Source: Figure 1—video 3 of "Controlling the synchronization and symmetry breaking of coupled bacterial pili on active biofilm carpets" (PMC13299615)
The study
The authors grow biofilms of the bacterium Pseudomonas nitroreducens on nutrient-poor agar plates (nematode growth medium), film their surfaces by time-lapse microscopy, and combine this with mutants of related Pseudomonas strains and numerical models to study how bacterial pili contribute to behaviour at the scale of the colony.

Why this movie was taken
It is part of the basic description of the biofilm surface. Most imaging in the study is at low magnification, with oblique or polarised light that is sensitive to surface topography; this is a close-up at 100× to view the surface at the scale of bacteria. One panel, image size given as 200 × 200 µm. The caption names no strain (the text implies unmutated P. nitroreducens) and no marker; the yellow-green colour is not explained and should not be read as a reporter. The exact illumination is not stated. No clock or scale bar is printed; the methods give 10 s between images in general, but not for this movie specifically. Many of the file's frames are repeats.

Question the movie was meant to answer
What do the bacteria at the biofilm surface do over time, and does the optical contrast of the surface change, and if so where and how?

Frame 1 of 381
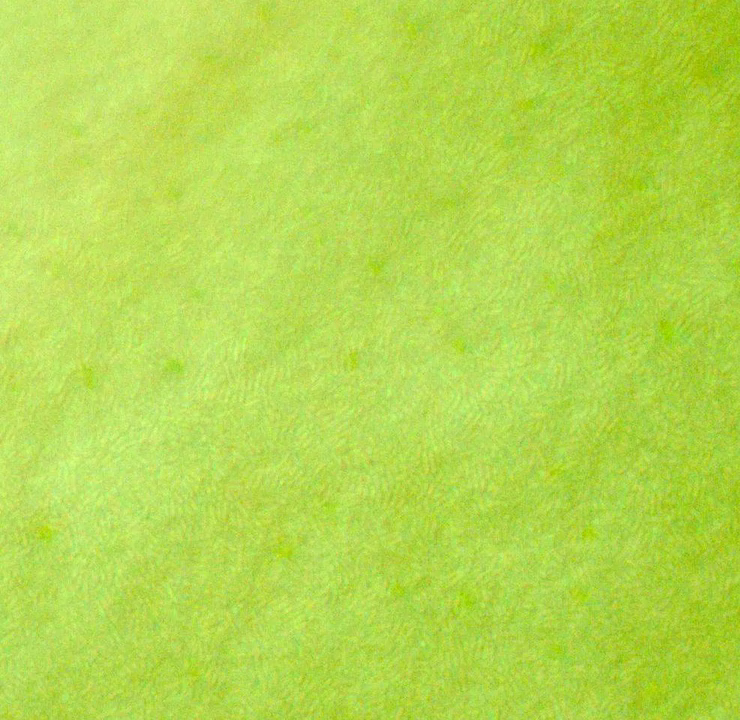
The bacteria form a dense, living sheet at the air-facing surface of a biofilm fed from below by nutrient-poor agar. *Pseudomonas* are rods a few micrometres long, held together by secreted matrix and a thin film of liquid. In *P. aeruginosa*, type IV pili generate force by cycles of extension and retraction driven by ATPase motors, and so move the cell over a surface (PMC5385500, PMC6821130). In a packed layer, each pull would also load the neighbours, so many small forces could add up to collective flow or tension that reshapes the surface. The study asks whether pili produce such colony-scale behaviour; this close-up asks what individual bacteria do while the surface contrast changes, or fails to.

At the start, the layer looks confluent: fine, rod-scale striations cover nearly the whole field, with no open agar. Neighbouring rods share an orientation over patches of roughly five to ten micrometres, and that direction varies between patches, as expected when elongated cells pack side by side. A paler band about 50 µm long already crosses part of the layer near one side of the field. It may be a sloping part of the surface, but a single frame cannot separate that from uneven illumination. Scattered dark spots a few micrometres wide might be small pits, upright cells or debris. With no label, contrast cannot report pilus activity, and one frame cannot show whether the cells are moving.

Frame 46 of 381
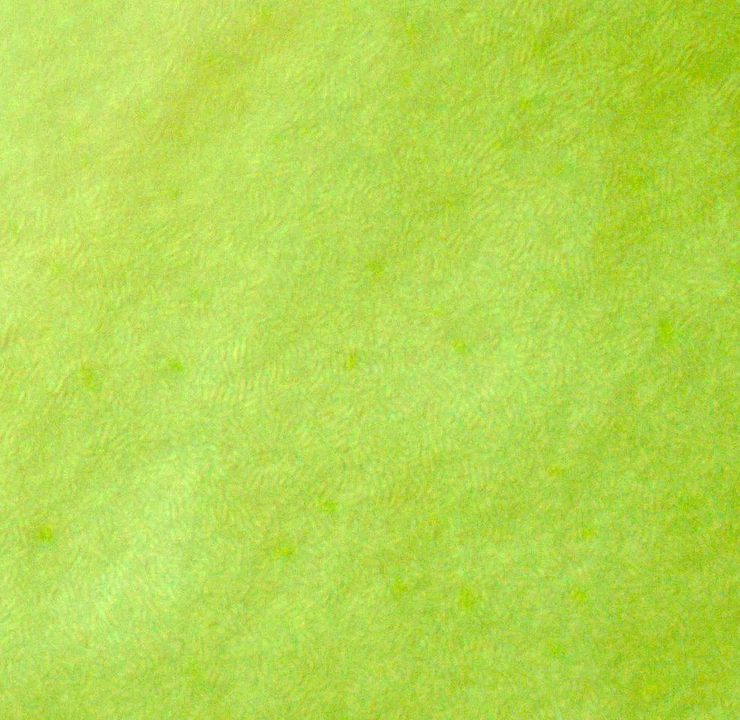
The biofilm surface is changing shape on a scale much larger than a cell, while the bacteria keep their places. The paler band near one edge of the field shifts by about 30 µm, brightens, and lengthens from roughly 50 to 80 µm. It also bends into a crescent: the end nearer the middle of the field moves least while the rest swings past it, so the deformation turns as it travels.

Rods throughout the layer stay within about half a micrometre of where they started and keep their orientation, so the cells are not being carried along with the band. Cells under it do lean forward slightly: where it crosses, their outlines shift by roughly 0.3 µm in its direction of travel. A change in local slope, height or cell tilt is therefore passing through the layer.

Pili pulling on neighbours could spread such a deformation as tension relayed from cell to cell, but liquid or matrix moving below the surface could do the same. Lamp drift fits poorly, since the broad shading elsewhere hardly changes. The dark spots also stay put, but they may be dirt in the optics, so the rods are the better evidence that cells hold their places.

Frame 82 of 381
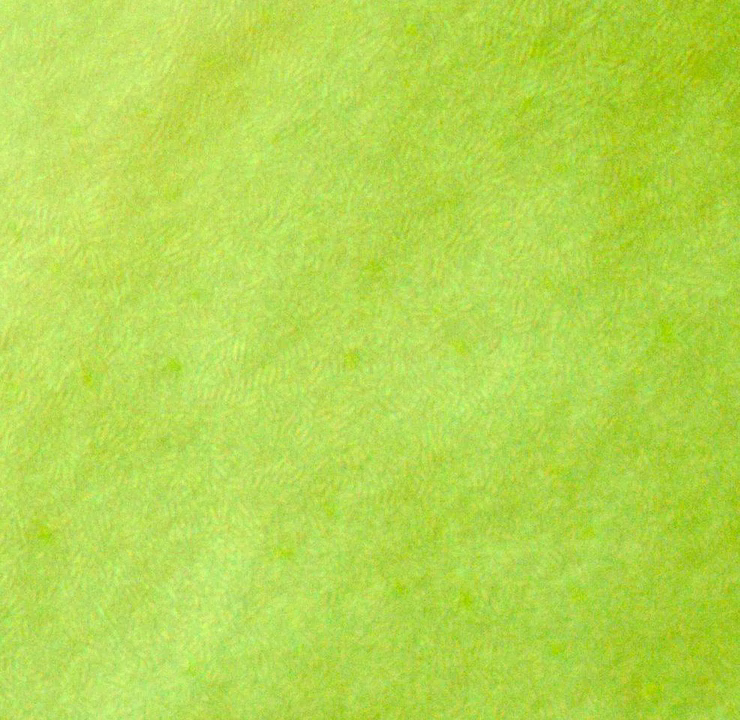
The deformation keeps swinging through the biofilm surface, and it fills out instead of dying away. The bright band's centre advances about 17 µm and the band becomes larger, reaching 95 µm or more before it runs out of view. Its first-crossed stretch dims and returns to the tone of its surroundings, while cells at its far end, which it is only now reaching, brighten strongly. The local fading is thus the passage of the band, not a loss of strength.

The inner end of the band, nearest the middle of the field, still moves least, so the band turns about that region. Rods ahead of, beneath and behind it keep their positions to within about 0.6 µm and keep their orientations, which supports a travelling change in surface shape, or in how cells tilt, over cells being carried along.

Each part of the layer therefore shifts slightly and recovers. If pili supply the pull, cells in successive regions would probably tighten and relax in turn. A passive bulge of fluid or matrix, draining and flattening, would be expected to fade as it spread, which this band does not clearly do. The rest of the field's shading barely changes.

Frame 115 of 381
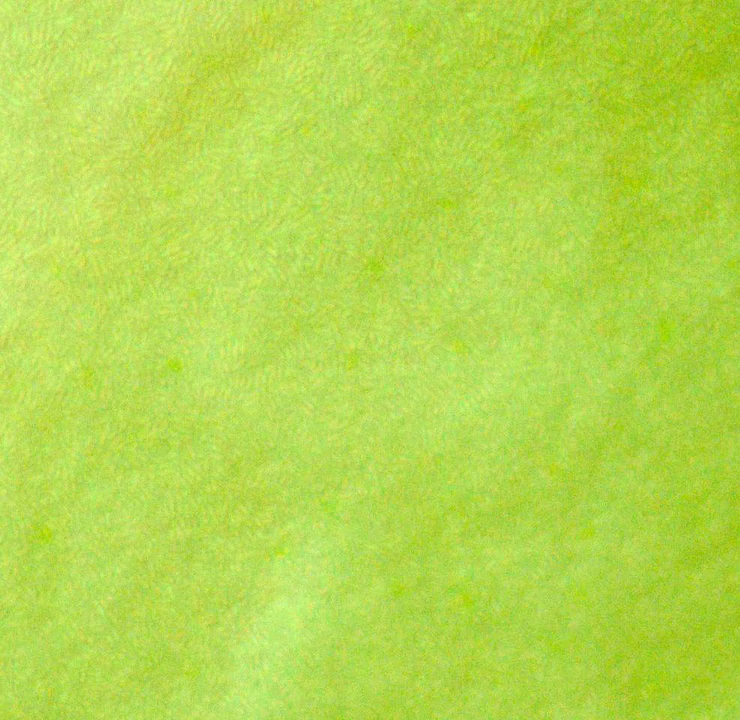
The surface disturbance is still travelling through the bacterial layer at nearly unchanged contrast, and its path has turned. The visible band narrows from a crescent to a streak about 65 µm long as its leading part leaves the field, and its centre advances about 25 µm, now mainly sideways compared with its earlier course. The cells behind it return to the surrounding tone. A front that swings round while keeping its strength fits poorly with a bulge that only drains and flattens. It fits better if each region renews the deformation when it arrives, by pili or another active force.

Rod outlines fade on the far side of the layer, including parts the band has not reached, and become clearer on the opposite side. Because this change does not follow the band, a slight focus shift across a tilted surface is the likely cause. The rods can still be matched in the softer regions, and they stay within about 0.4 µm of their places. Where the band crosses, they shift roughly 0.3 µm in its direction of travel and then come back.

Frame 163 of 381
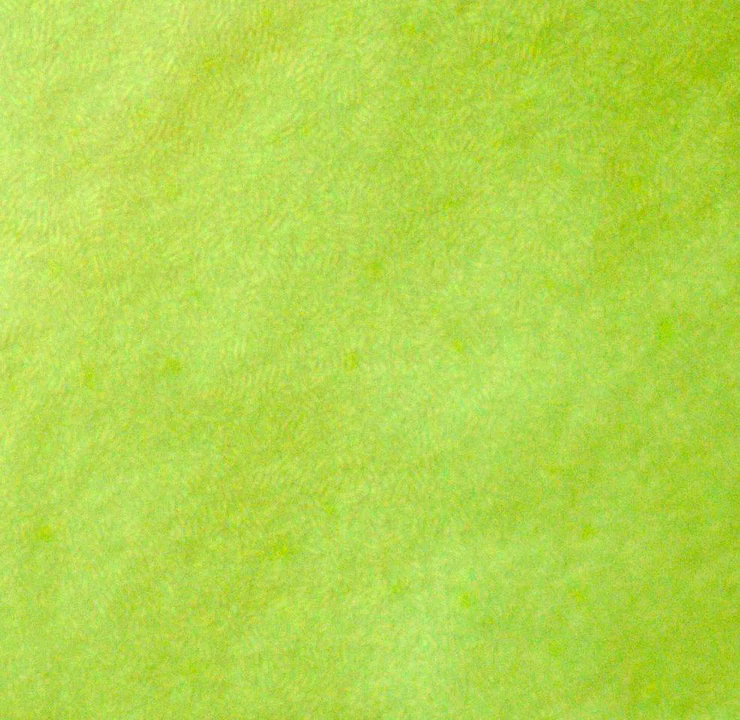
The bacterial layer now carries a second kind of contrast at the inner end of the travelling band. The bright streak sweeps about 40 µm further, at a steady pace per frame and with nearly unchanged contrast. From about frames 124-133 a dull patch appears where the band's inner end has just passed. It strengthens, moves about 20 µm and lengthens to about 50 µm by the end of the interval, and does not fade.

The patch sits close to the point about which the band has been turning. This suggests that the same front is curling round its own inner end: its slope there begins to face the other way, so it looks dull where the rest looks bright. Slower local settling of cells or matrix could also leave a dull patch, but would not explain why it forms exactly at the band's end.

Rods that had been softly focused become distinguishable again and still form aligned patches. Those under the streak shift forward by about 0.3 µm and return, with no lasting displacement above 0.6 µm. The layer probably tilts or rises and then recovers, through pilus tension, matrix elasticity or fluid movement, which these frames cannot separate.

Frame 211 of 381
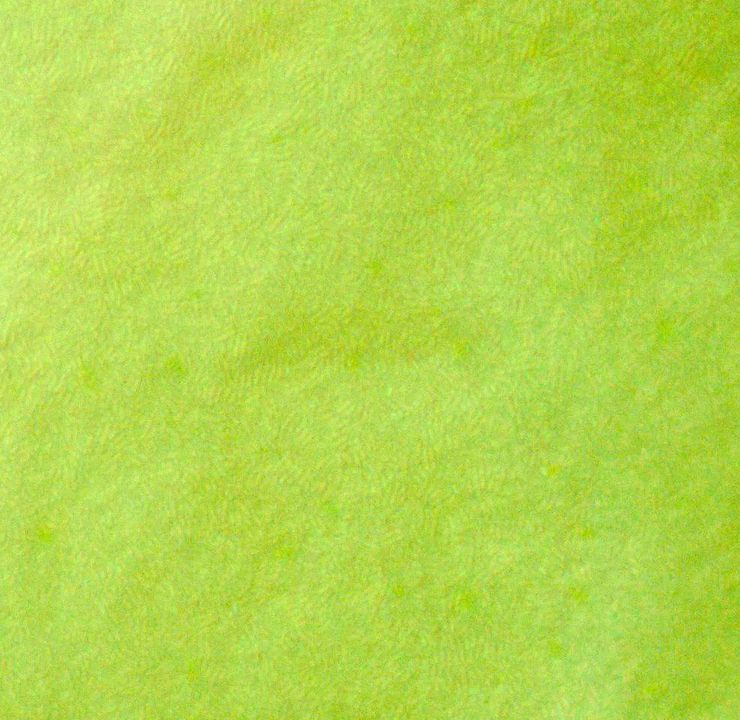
The bacterial layer now shows its bright band and dull streak as neighbouring parts of what is probably one curved front. The band advances about 50 µm and becomes patchy, but its brightest parts keep their contrast. The dull streak, already about 50 µm long at the start, stays nearly in place until about frame 190. It then lengthens quickly to about 100 µm and begins to move away from the turning point, by roughly 15 µm.

As it lengthens, one end of the streak reaches out until it meets the inner end of the bright band. A single ridge lit from one side would look like this: bright where its leading slope faces the light, dull where it faces away, and hard to see where the two meet. The deformation therefore seems to wrap around the turning point, as a spiral wave does, rather than arise as a separate second event.

Rods along the streak keep their place and orientation, so it need not involve cell rearrangement. A front that keeps its strength as it turns fits active relay between cells, perhaps by pili, better than one slow flow of fluid or matrix, but the driver is not visible.

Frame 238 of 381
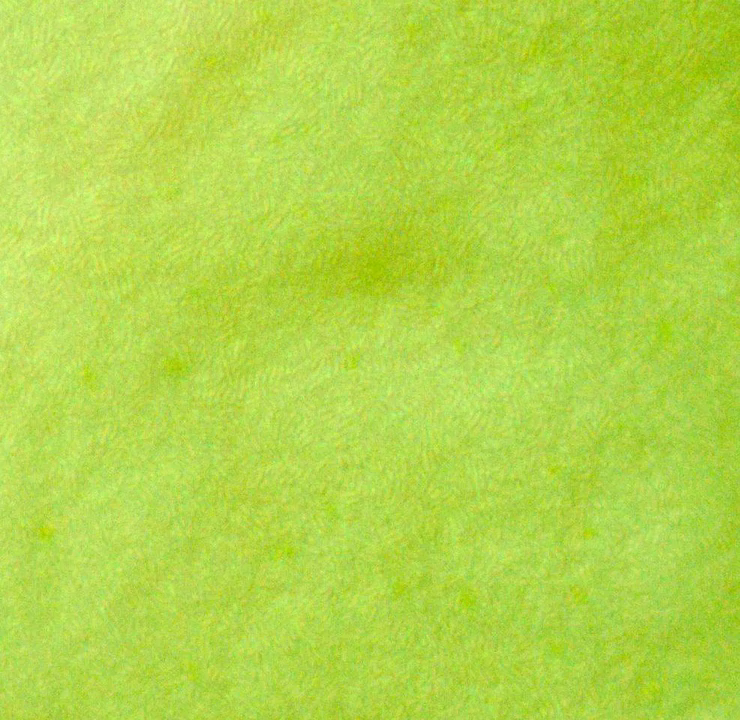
The dull part of the front now travels steadily across the bacterial layer, away from the turning point. Its middle advances about 23 µm, and the arc lengthens to about 120 µm. Behind it the cells regain the ordinary tone, and the inside of the arc becomes slightly paler. The bright part meanwhile reaches the edge of the field, where it is smaller but still has strong contrast.

One end of the dull arc stays close to the turning point while the middle and the far side move outward, so the front unwinds as a curve around that point. Its parts head in different directions at the same time, which argues against one steady flow of fluid or matrix sweeping the field.

The arc's core passes over a dark spot without slowing, so nothing suggests that it catches there. Groups of aligned rods along its path stay within about 0.5 µm of their places, so the cells are still not being carried along. Pilus tension relayed between neighbours remains a plausible but untested driver.

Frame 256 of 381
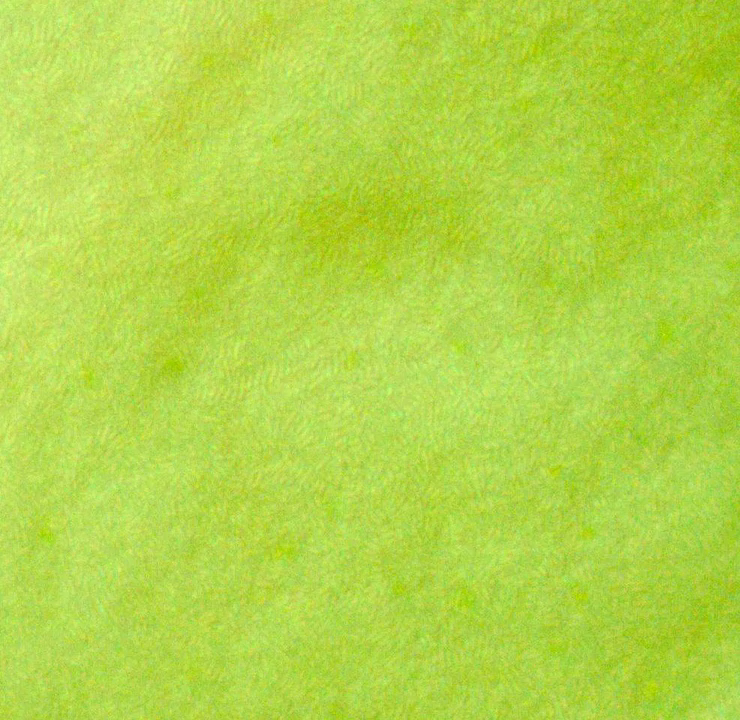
The curved front continues through the bacterial layer at an even pace. Its middle moves roughly 13 µm outward and the side farther from the turning point about 9 µm, while the arm near the turning point moves only about 5 µm. Sections near the centre of a turning wave would be expected to advance least, as the arm does here.

The arm also darkens and lengthens toward a larger dark spot, and a weaker dull stretch extends on the other side, so the arc spans about 120 µm. Part of the core looks broader and fainter, but the darkest part of the arc keeps its contrast, so the wave is not weakening as it spreads.

Aligned rods inside the arc hold their places and orientation. As the core crosses, they shift about 0.2-0.3 µm outward and then begin to return, so each cell leans or lifts briefly as the front arrives. Pilus tension or matrix elasticity could relay such a change, but the frames do not identify the driver.

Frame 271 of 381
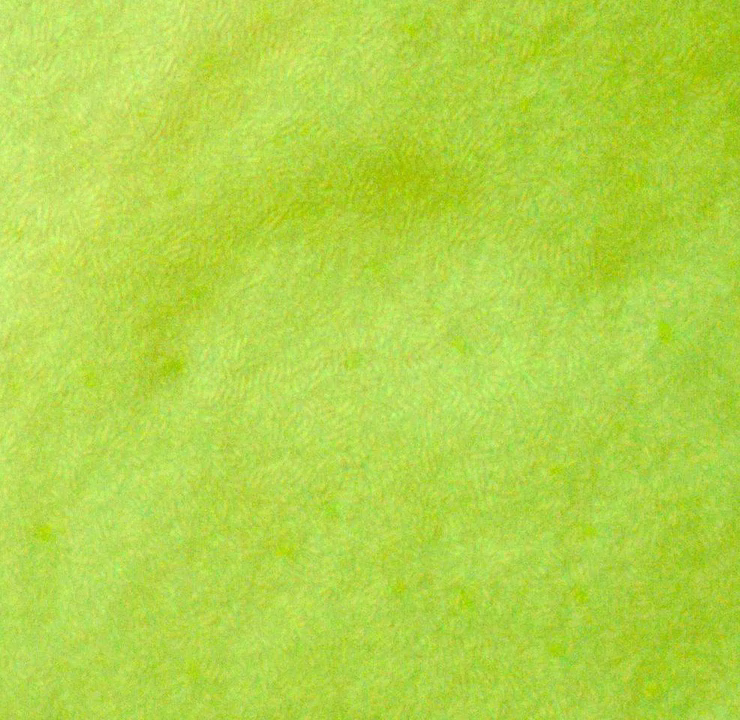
The bacterial layer carries the front as a curved arc that opens outward, so neighbouring regions deform in sequence rather than as isolated dips. The middle and the bend next to it advance about 8-9 µm, the far flank about 12 µm and the arm near the turning point about 6 µm. The arm fills in beside the larger dark spot, and the arc now spans about 140 µm, with a stretch of weaker contrast between the core and the flank patch.

The front keeps its contrast as it spreads. This would fit cells pulling in turn and renewing the deformation, perhaps with pili, but contrast also depends on slope direction and is not a measure of force. The weak stretch may therefore be a section whose slope gives little contrast, not a place where the wave is absent.

Aligned rods inside the arc stay put to within about 0.3 µm, so the shape change still travels much farther than the cells.

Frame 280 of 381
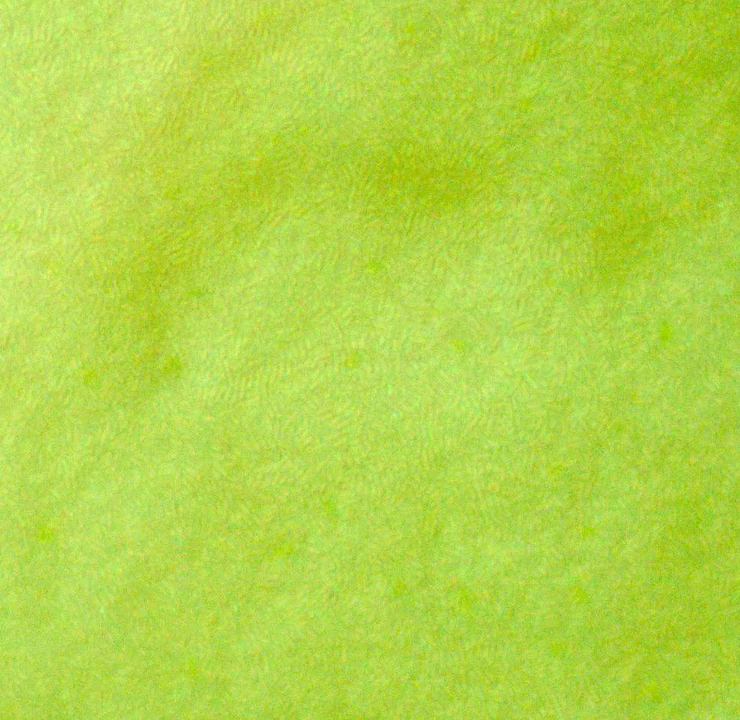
The bacterial layer keeps relaying the curved deformation outward, with all sections still moving. The leading edge advances about 5-7 µm in the arm, bend, middle and far flank alike. The rear edge clears faster in the middle, by about 9 µm, than in the flank, where the dull tone lags and moves only about 3 µm. The darkest part of the core shifts sideways along the front more than outward, so it is a poor guide to the front's own movement.

Cells just inside the arm return to the paler tone. A small dark spot that lay within the arm is left behind it, and the larger spot now sits at its inner edge. Striped groups of rods nearby keep their place and orientation. Rods crossed by the far part of the arc shift about 0.2 µm in its direction of travel, consistent with a brief lean.

The lag of the rear edge in the flank may reflect slower recovery of cells there, or a local slope that changes the contrast. Local relay by pilus pulling would produce this kind of advance, but so could elastic recoil or fluid moving below the cells.

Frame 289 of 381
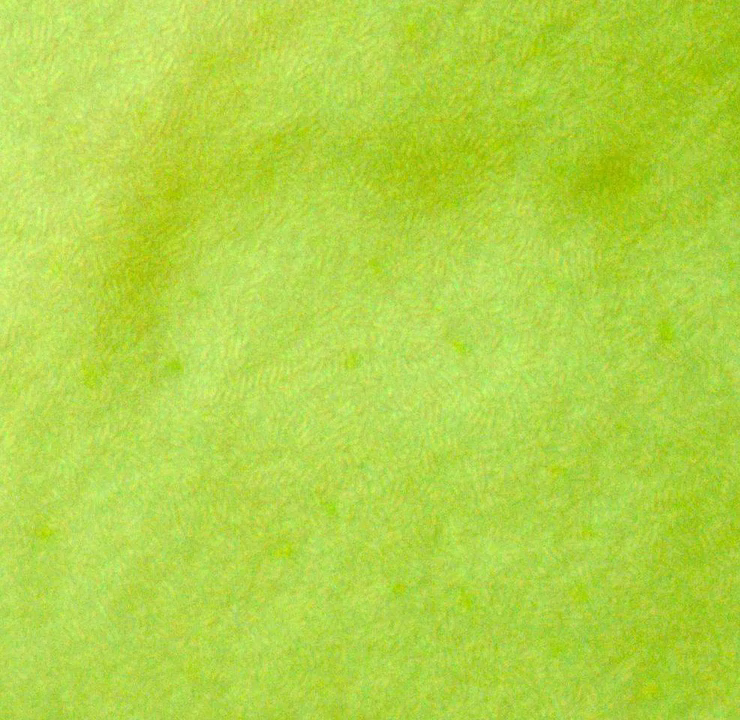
The curved deformation keeps moving outward through the bacterial layer, and its far flank picks up pace. The leading edge there advances about 9 µm, against about 6 µm in the middle and bend and 4 µm in the arm. The flank's darkest spot jumps about 15 µm outward, because its inner part pales while its outer part darkens. The front itself moves less than this jump suggests, so the jump is partly a change in which cells give the strongest contrast.

The arm darkens and clears the larger dark spot. Part of the core becomes broader and fainter, though the arc's darkest contrast is unchanged. Striped rods just inside the flank keep their place and orientation as the front moves away.

A front whose sections speed up and slow down slightly would fit neighbours responding to local strain, perhaps by pilus retraction. Patchy stiffness or pre-existing slope could make a smoothly passing deformation look the same, so these frames do not show a threshold.

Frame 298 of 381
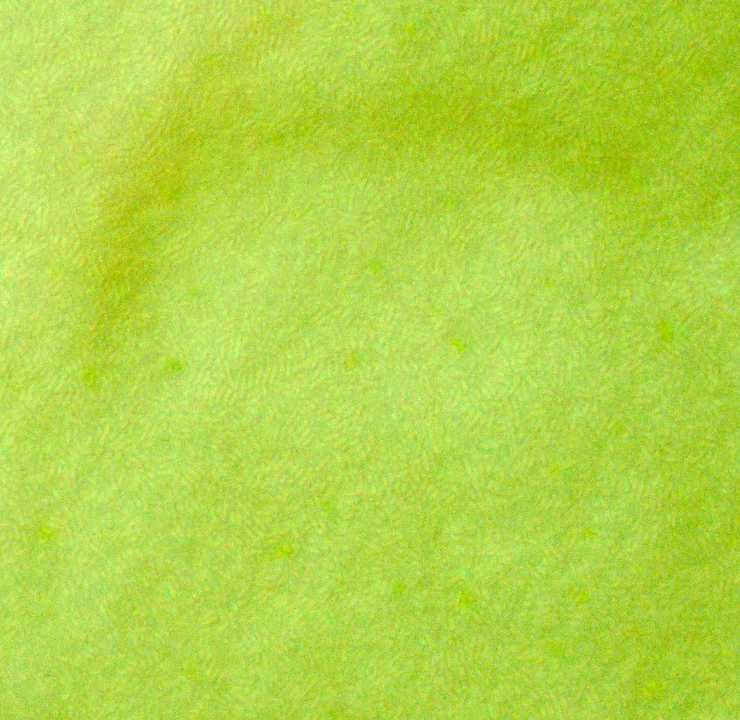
The bacterial layer now deforms along one clearly connected front, because the weak stretch beside the flank darkens. The far flank makes the largest advance, about 15 µm at both its leading and rear edges, so the lag in recovery there is made up. The middle advances about 7-9 µm, the bend about 7 µm and the arm about 5-6 µm. Together they form an arc more than 180 µm wide around a broader recovered interior.

Sections that change pace yet stay aligned suggest mechanical coupling: a lagging region is probably drawn forward by deformed neighbours. Pilus pulling between adjacent cells could provide that coupling, but so could tension in a shared elastic matrix.

Interior rods near the arm hold their places and orientation. Those under the middle and the arm shift about 0.25-0.35 µm outward as the front crosses, each in the local direction of travel. The cells therefore seem to lean with the wave rather than ride it.

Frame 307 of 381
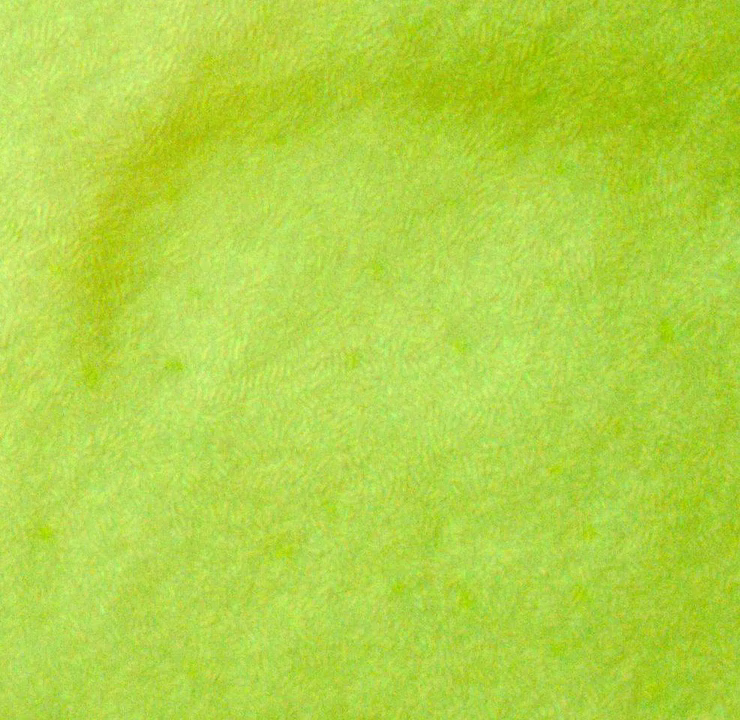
The bacterial layer keeps passing the deformation outward as one connected arc. The flank again moves most, about 10 µm, while the middle advances about 6-8 µm, the bend about 6 µm and the arm about 3-4 µm. The arc now stretches across nearly the whole field, with its flank running out of view in the already duller corner.

The arm becomes narrower and more continuous. Its tail, which lies closest to the point about which the wave turns, slips gradually away from that point along almost the same line and reaches another dark spot. Where the tail ends, the front probably continues with a slope that gives no contrast.

Moving sections within an unbroken front support mechanical coupling. Cells probably tilt when neighbouring strain reaches them, then relax; pilus retraction could renew that strain, but matrix elasticity or fluid beneath could also carry it. Striped rods behind the flank stay put, so the front has passed without visibly rearranging them.

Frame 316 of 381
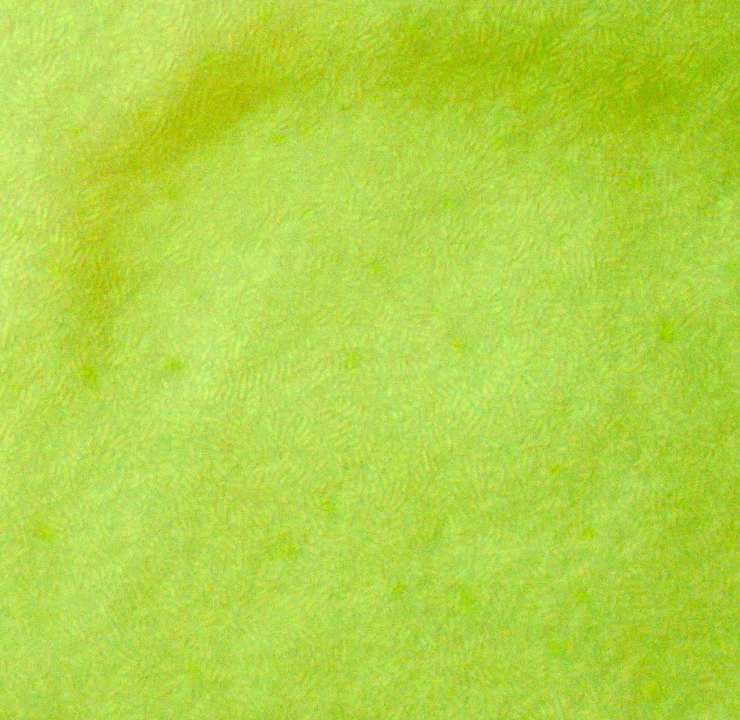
The bacterial layer keeps passing the deformation outward as a continuous front. The middle advances about 6 µm, the bend about 4-5 µm, the far flank about 7 µm and the arm about 3 µm. A paler stretch seems to open between the bend and the middle, but cells there are darkened relative to their own resting tone as strongly as anywhere in the arc. Permanent shading of the layer, which is lighter on one side of that stretch, makes the front look broken.

The slower arm and faster middle make the front bend more sharply between them. The arm's tail still ends at the dark spot. Just inside the tail, a faint paler patch begins to form close to the wave's turning point, which may be only the rebound of the surface behind the front.

Interior striped rods hold their places to within about 0.3 µm, so cells probably still tilt and settle locally. Uneven pilus pulling or patchy matrix stiffness could set the different speeds.

